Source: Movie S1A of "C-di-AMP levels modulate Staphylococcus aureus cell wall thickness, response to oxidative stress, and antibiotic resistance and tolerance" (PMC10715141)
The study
The authors compare the MRSA strain LAC* with mutants that make less c-di-AMP (dacA G206S) or degrade less of it (ΔgdpP, ΔgdpP/Δpde2), examining growth, oxidative stress, cell wall and antibiotic response.

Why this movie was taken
It is the representative wild-type recording; companion movies show the three mutants. Single cells grow without antibiotic in a microfluidic device, in chambers 25 µm long, 0.93 µm high and 1.2 to 1.6 µm wide, perpendicular to a flow channel supplying fresh TSB with 0.01% Tween20 at 37°C. Cells recovered 4 to 5 h after loading before imaging. Phase contrast, 100× objective, no fluorescent marker; one field, one frame every 2 min for about 5 h (printed clock, h:min, 00:00 to 04:58). Scale bar 10 µm. The cyan boxes are not explained in the caption; they probably mark filled chambers detected by the analysis script. The large characters above the chambers are probably position labels on the chip.

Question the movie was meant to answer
How large are individual wild-type cells, and how much time passes between their divisions?

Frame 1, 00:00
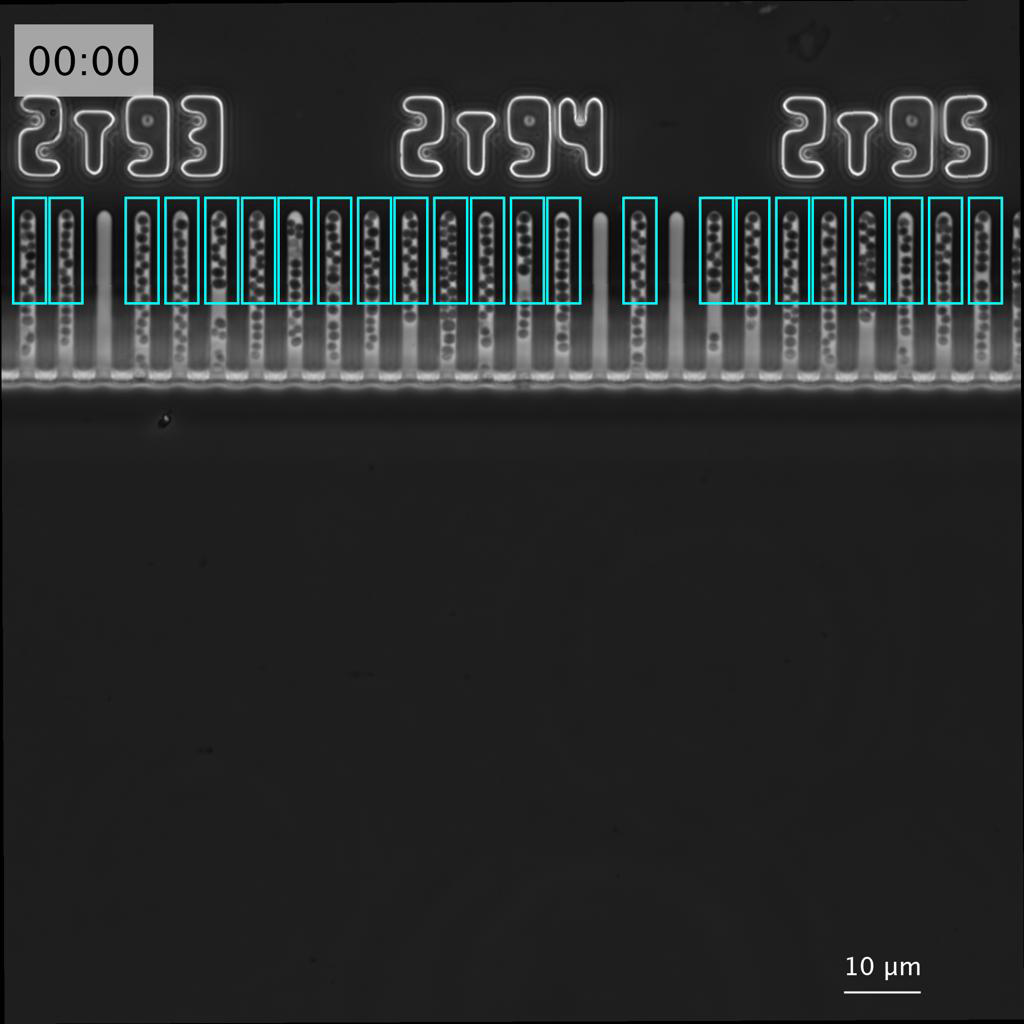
These are wild-type *Staphylococcus aureus*, round cells with a thick peptidoglycan wall. Each cell normally enlarges, builds a septum across its middle (guided by FtsZ) and splits into two daughters, with successive division planes roughly perpendicular. DacA makes c-di-AMP, and GdpP and Pde2 degrade it. In other work this messenger restrains potassium and osmolyte uptake, linking it to turgor, wall stress and possibly cell size. This strain sets the baseline size and division interval against which the mutants will be judged.

Each chamber is closed at one end, so nutrients should diffuse in from the flow channel while growth pushes surplus cells out to be washed away. The innermost cells are therefore the easiest to follow over generations.

Most chambers already hold populations, in single file or staggered rows, and three are clearly empty. The cells are about 1 to 1.5 µm across and mostly phase-dark, consistent with intact, dense cytoplasm. Touching pairs are probably recent sisters or cells partway through division, but neighbours pressed together would look similar. Packing is dense at the closed ends, with gaps toward several mouths, so room remains for expansion. The mixed sizes suggest an unsynchronised population, though growth rate cannot be judged from one frame.

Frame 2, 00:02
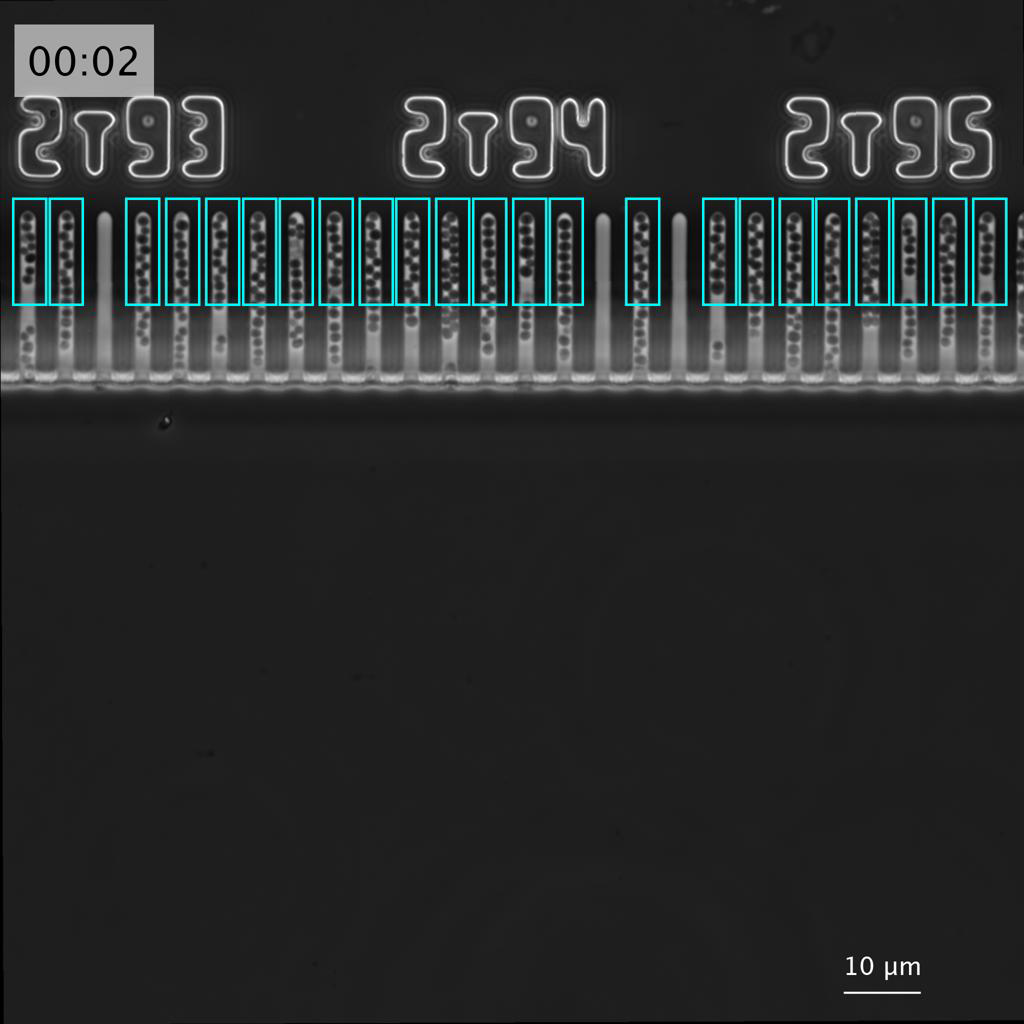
Over these two minutes the cells mostly rearrange, moving too fast for growth to explain. In rich medium at 37°C, *S. aureus* typically doubles in roughly 25 to 30 minutes, so a cell should add only a few percent to its volume between frames, and no division can be identified with confidence. Yet several files have split into blocks: in two chambers near the 2T95 label, a cell-free gap opens or widens between the inner group and the cells nearer the mouth, while in one chamber beneath 2T93 a gap closes.

*S. aureus* has no flagella, so the cells are probably sliding passively, jostled by diffusion or small pressure changes from the channel. Sudden separation of daughters, which in other work takes milliseconds, could also push neighbours, but this frame rate cannot show it.

The cells remain round and phase-dark, with no obvious lysis, and the empty chambers stay empty. Because gaps also open among inner cells, following a lineage will depend on neighbour order as well as position.

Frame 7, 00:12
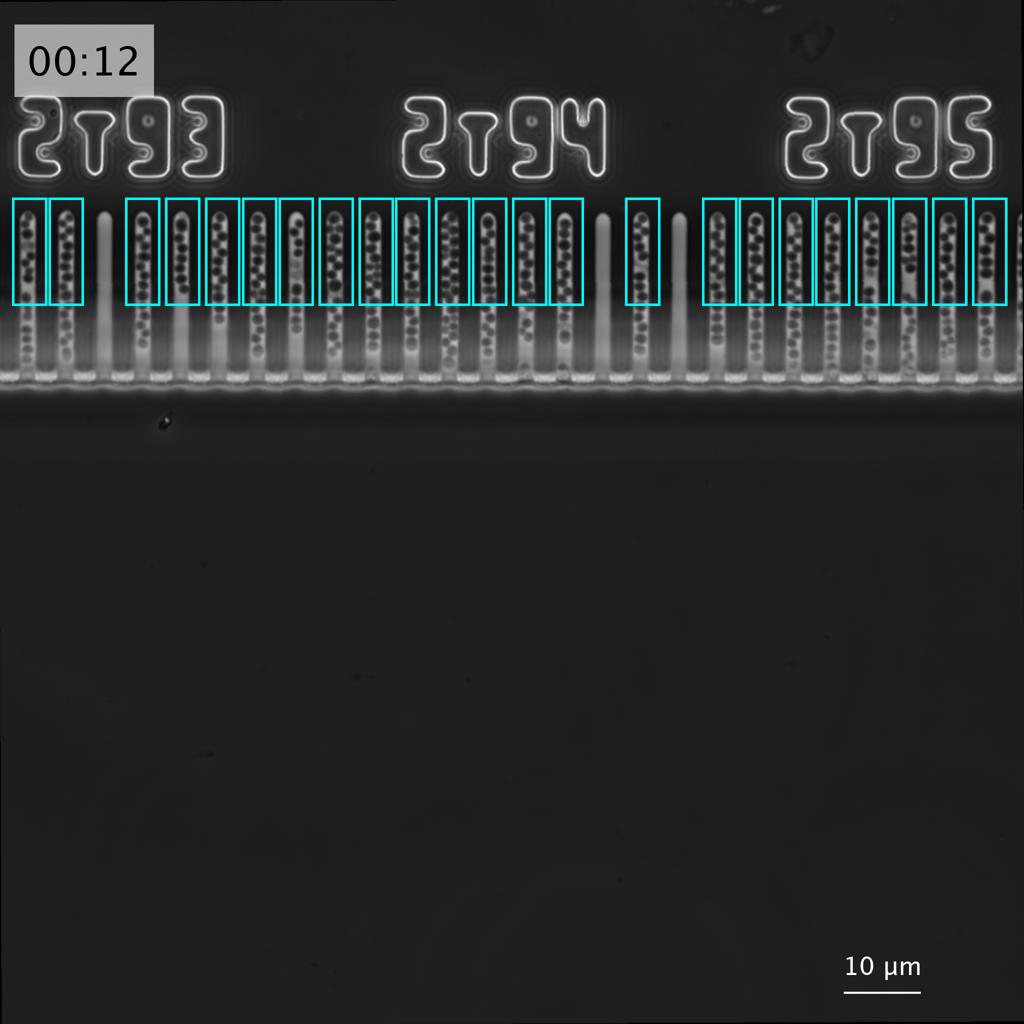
The wild-type populations behave as an outflow system fed by divisions that can be seen one at a time. In the next-to-last occupied chamber beneath 2T94, the innermost cell is round and dark at 00:04 and two smaller, paler daughters at 00:06, with cells farther out splitting by 00:08. Phase contrast does not show the septum forming, so what appears is the final separation of daughters. In other work this takes about 2 ms (PMC4557339), which is why it fits inside one frame here and jolts the whole file.

Sliding adds to this. In the chamber beside the right-hand empty one, two outer cells at the mouth disappear by 00:06, then the inner file lengthens stepwise from about 13 to 18 µm in six minutes, far more than growth could give.

Loss is clear too. One chamber beneath 2T93 keeps its inner cells but has lost its outer group, probably swept out by flow, while two chambers near 2T94 have cells at their mouths. Cell number per chamber therefore reflects births minus exits, so division times must come from retained inner cells.

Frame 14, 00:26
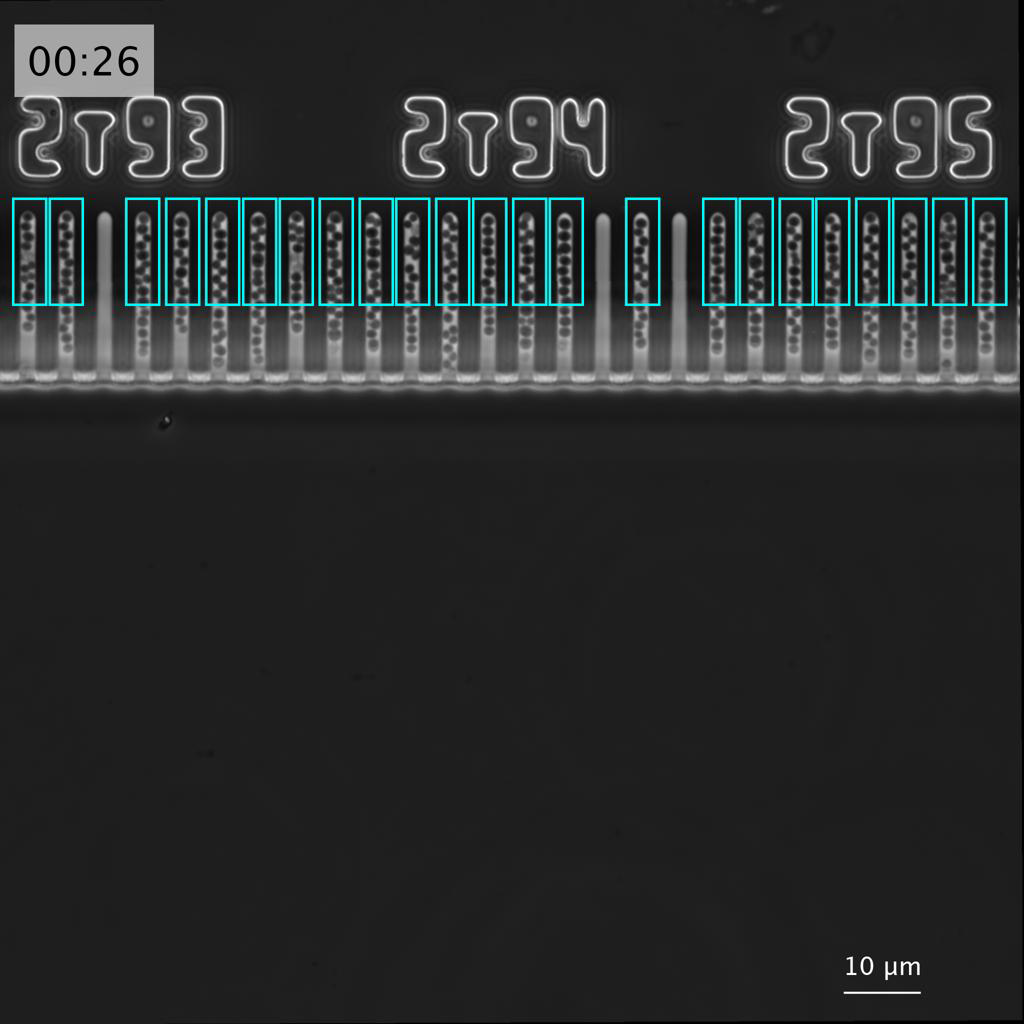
The wild-type cells are refilling their chambers by division while still losing neighbours at the mouths. In the chamber beneath 2T93 that had lost its outer group, the file lengthens from about 10 to 15 µm in 14 minutes, and its innermost cell separates into two at 00:14. In the next chamber toward the closed left side, the large innermost cell does so at 00:20. In the next-to-last occupied chamber beneath 2T94, the innermost cell divides at 00:26, twenty minutes after its own birth, one complete interval.

Gap closure shows two speeds. In the last complete chamber beneath 2T95, the gap disappears within one frame, which must be sliding. Two chambers to its left, a wider gap shrinks over about ten minutes, as expected if growing cells gradually fill it.

Not every cell survives. In the first chamber left of the 2T95 label, the innermost cell shrinks at 00:22 and is a pale remnant by 00:24. Loss of phase-dark cytoplasm in place is probably lysis. Elsewhere files end deeper, notably in the leftmost chamber, so their outermost cells have probably been washed out.

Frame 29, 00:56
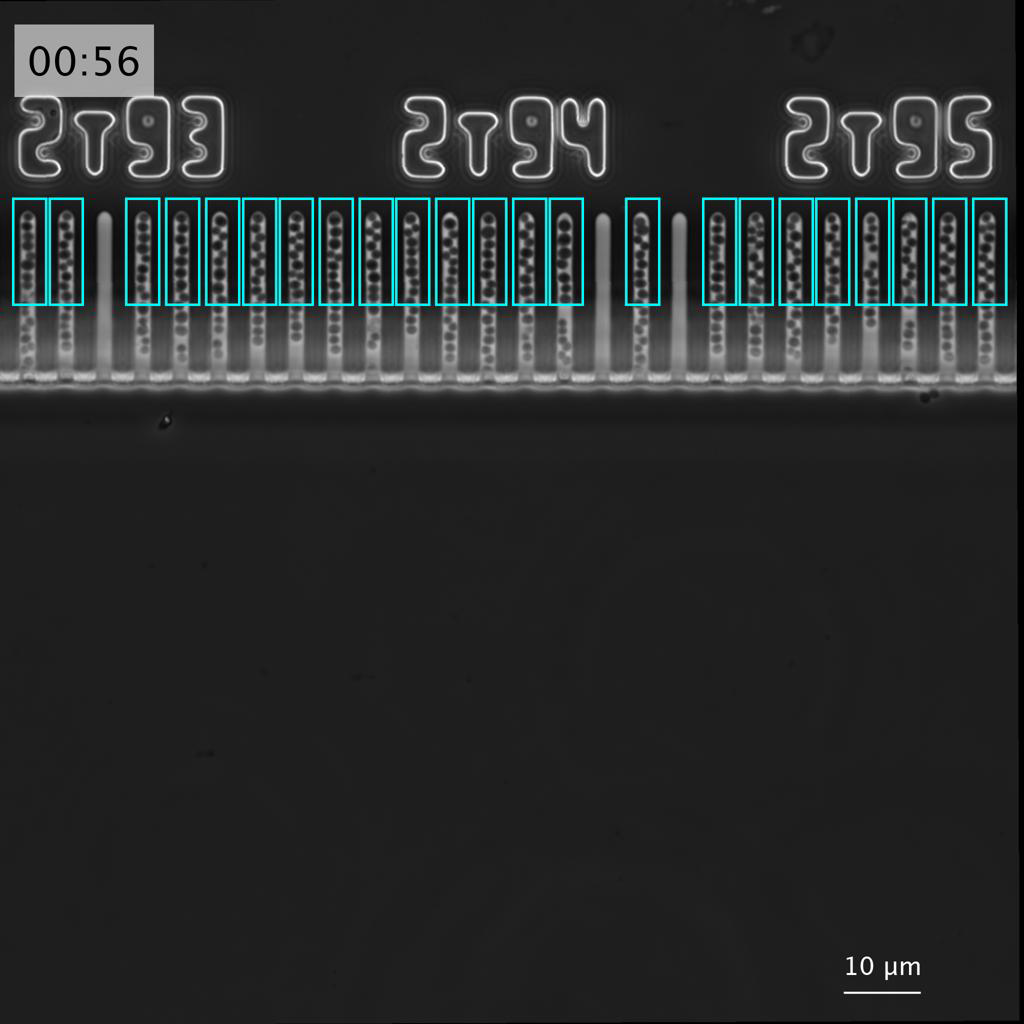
The wild-type populations look close to a steady state, with births inside the chambers roughly balanced by exits at the mouths. In the first chamber after the left-hand empty one, the innermost cell divides at 00:46, 26 minutes after the split at 00:20. In the next-to-last occupied chamber beneath 2T94, the innermost cell divides at 00:54, 28 minutes after its last split. Files that kept every daughter would therefore have about doubled, yet most still occupy 15 to 20 µm.

One cell departs from the cycle. Second from the closed end in the third chamber beneath 2T94, it is larger than its neighbours by about 00:46 and keeps swelling without splitting while cells around it divide. Blocked or delayed septation would do this; the cause is not visible. In the first chamber left of 2T95, another enlarged cell abruptly becomes a smaller, irregular dark body at 00:36, possibly from damage or a failed split.

Export is abrupt. A middle file beneath 2T95 drops from about 19 to 14 µm at 00:50, then reaches about 15 µm by 00:56, as growth alone could give. A dark cluster outside a nearby mouth at 00:56 is probably expelled cells, though it could have drifted.

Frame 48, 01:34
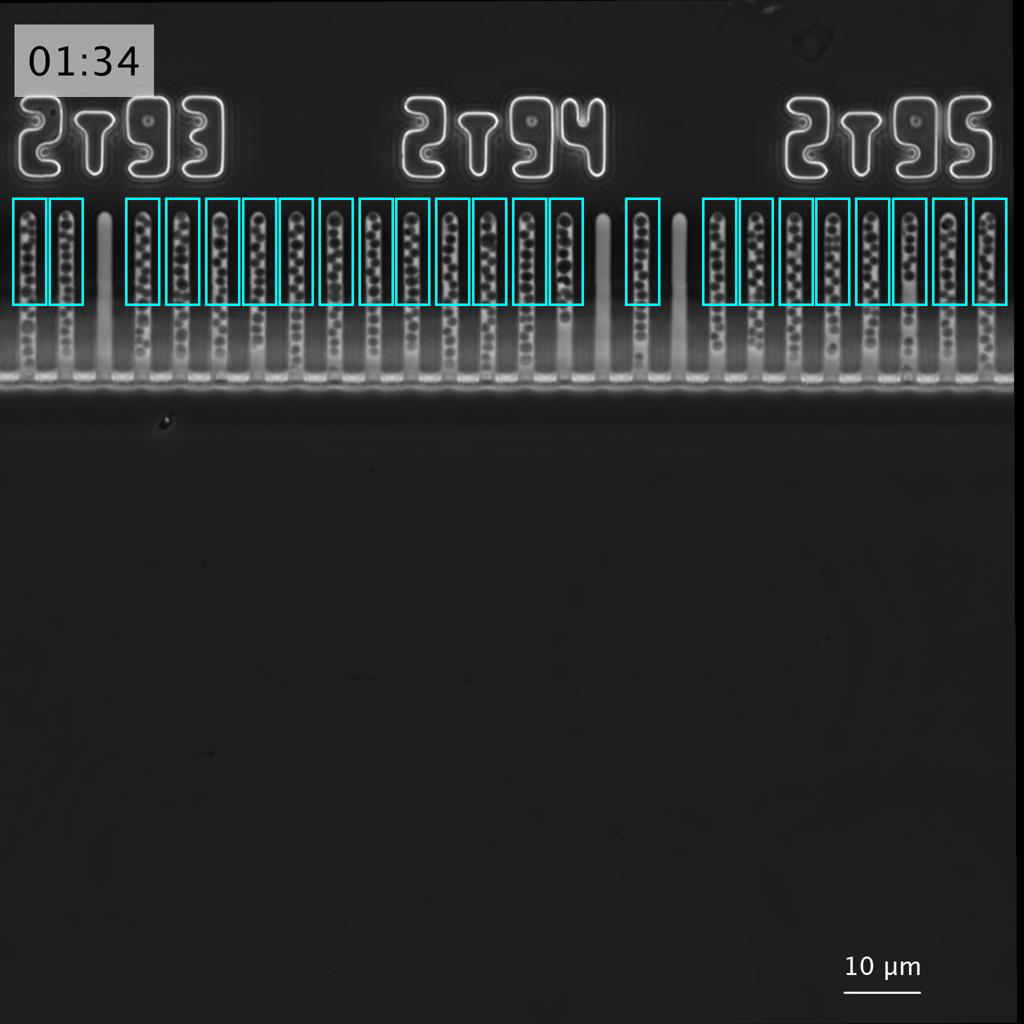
The wild-type populations keep turning over at near-constant size, with most files still filling roughly 15 to 20 µm. In the first chamber after the left-hand empty one, the innermost cell divides at about 01:10 and 01:34, two successive intervals of 24 minutes, so steady length conceals more than one generation.

A few cells fail. In the second chamber beneath 2T94, a large, dark innermost cell is one pale body at 00:58 and stays pale at the closed end for over 20 minutes while its neighbours divide. The chamber is shallower than a cell, so it could hardly have left focus; it has probably lysed. In the third chamber beneath 2T94, the swollen cell, now about 2 µm across, passes the whole interval unsplit.

Export is episodic. The third chamber from the right has a split file at 01:02 and 01:08, a shorter closed one at 01:16, a file again near its mouth by 01:28, and a new gap at 01:34. Loss followed by regrowth fits, with sliding probably opening the gaps. The last occupied chamber beneath 2T94 now ends at about 14 µm. The dark cluster outside the chambers is gone by 01:16; its origin remains uncertain.

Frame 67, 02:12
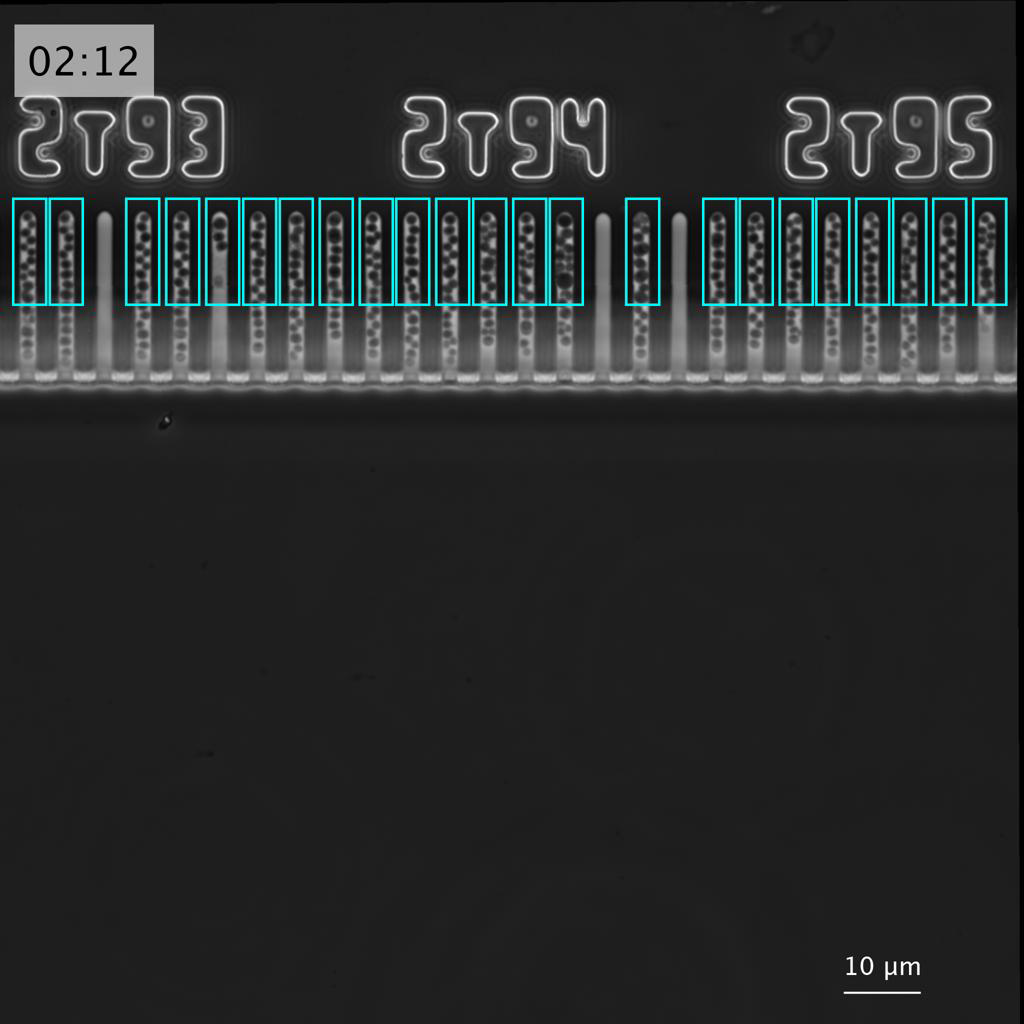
The wild-type populations lose cells both by washout and by death, while survivors regrow. In the rightmost complete chamber, the file reaches close to the mouth at 01:40, yet by 01:42 only a group 6 or 7 µm long remains, too abrupt for anything but slippage. Those survivors rebuild the file to about 13 µm by 02:12, near-doubling in 30 minutes, and several visibly split on the way, which fits the usual rich-medium rate.

In the chamber at the right end of the 2T93 group, an enlarged dark cell turns pale within one frame at 01:46 and stays as a ghost, so it has probably lysed. Between 02:00 and 02:06 the cells beyond it are swept out, leaving three dark inner cells with the ghost just outside them.

Other cells first shrink and darken, then fade: the innermost cell of the isolated chamber at 01:46 to 01:52, and a cell near the closed end of the second chamber from the left at 01:42 to 01:46. The swollen cell in the third chamber beneath 2T94 also contracts suddenly at 01:44, leaving a gap around a dark, oval remnant. Sudden loss of turgor would do this, but nothing here reports its cause.

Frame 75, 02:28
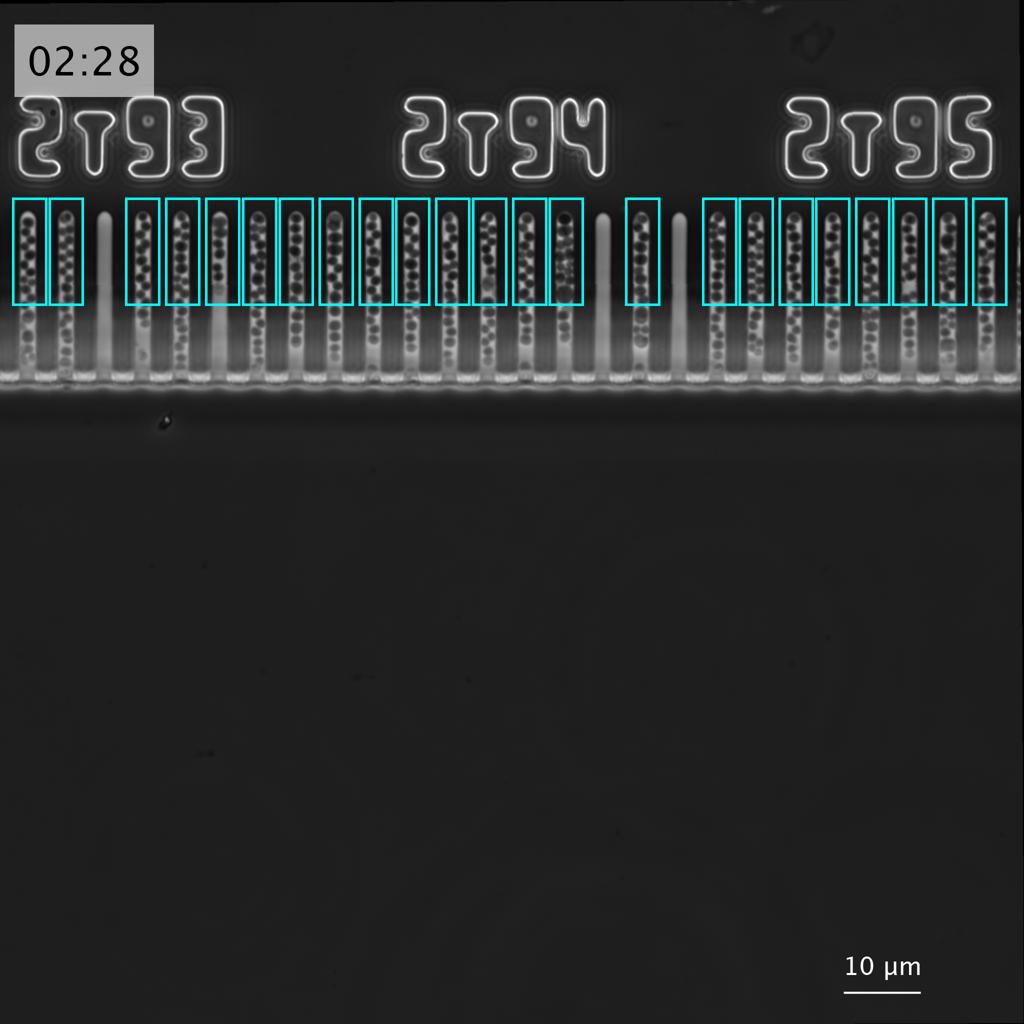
The wild-type survivors of both flushes are dividing, and one chamber allows births to be counted directly. At the right end of the 2T93 group, three dark inner cells become five at 02:14, when two neighbours split in the same frame, and six at 02:28, when the large innermost cell splits. The dark file lengthens from about 5 to 9 µm, partly because each separation spreads the cells. The pale ghost beyond them stays pale and is only pushed outward, as a dead remnant would be. The rightmost complete file lengthens from about 13 to 17 µm, roughly what growth would give.

In the last occupied chamber beneath 2T94, an undivided cell about 2 µm across acts like a loose plug. It is moved outward from about 9 to 11 µm as cells multiply behind it, and these are now packed two or three abreast. Growth behind an oversized cell probably raises the local pressure and widens the packing.

Export continues elsewhere. In the third chamber from the right, the outer cells are gone by 02:18, the file extends again, and a gap opens by 02:26, so part of that recovery is spacing rather than biomass.

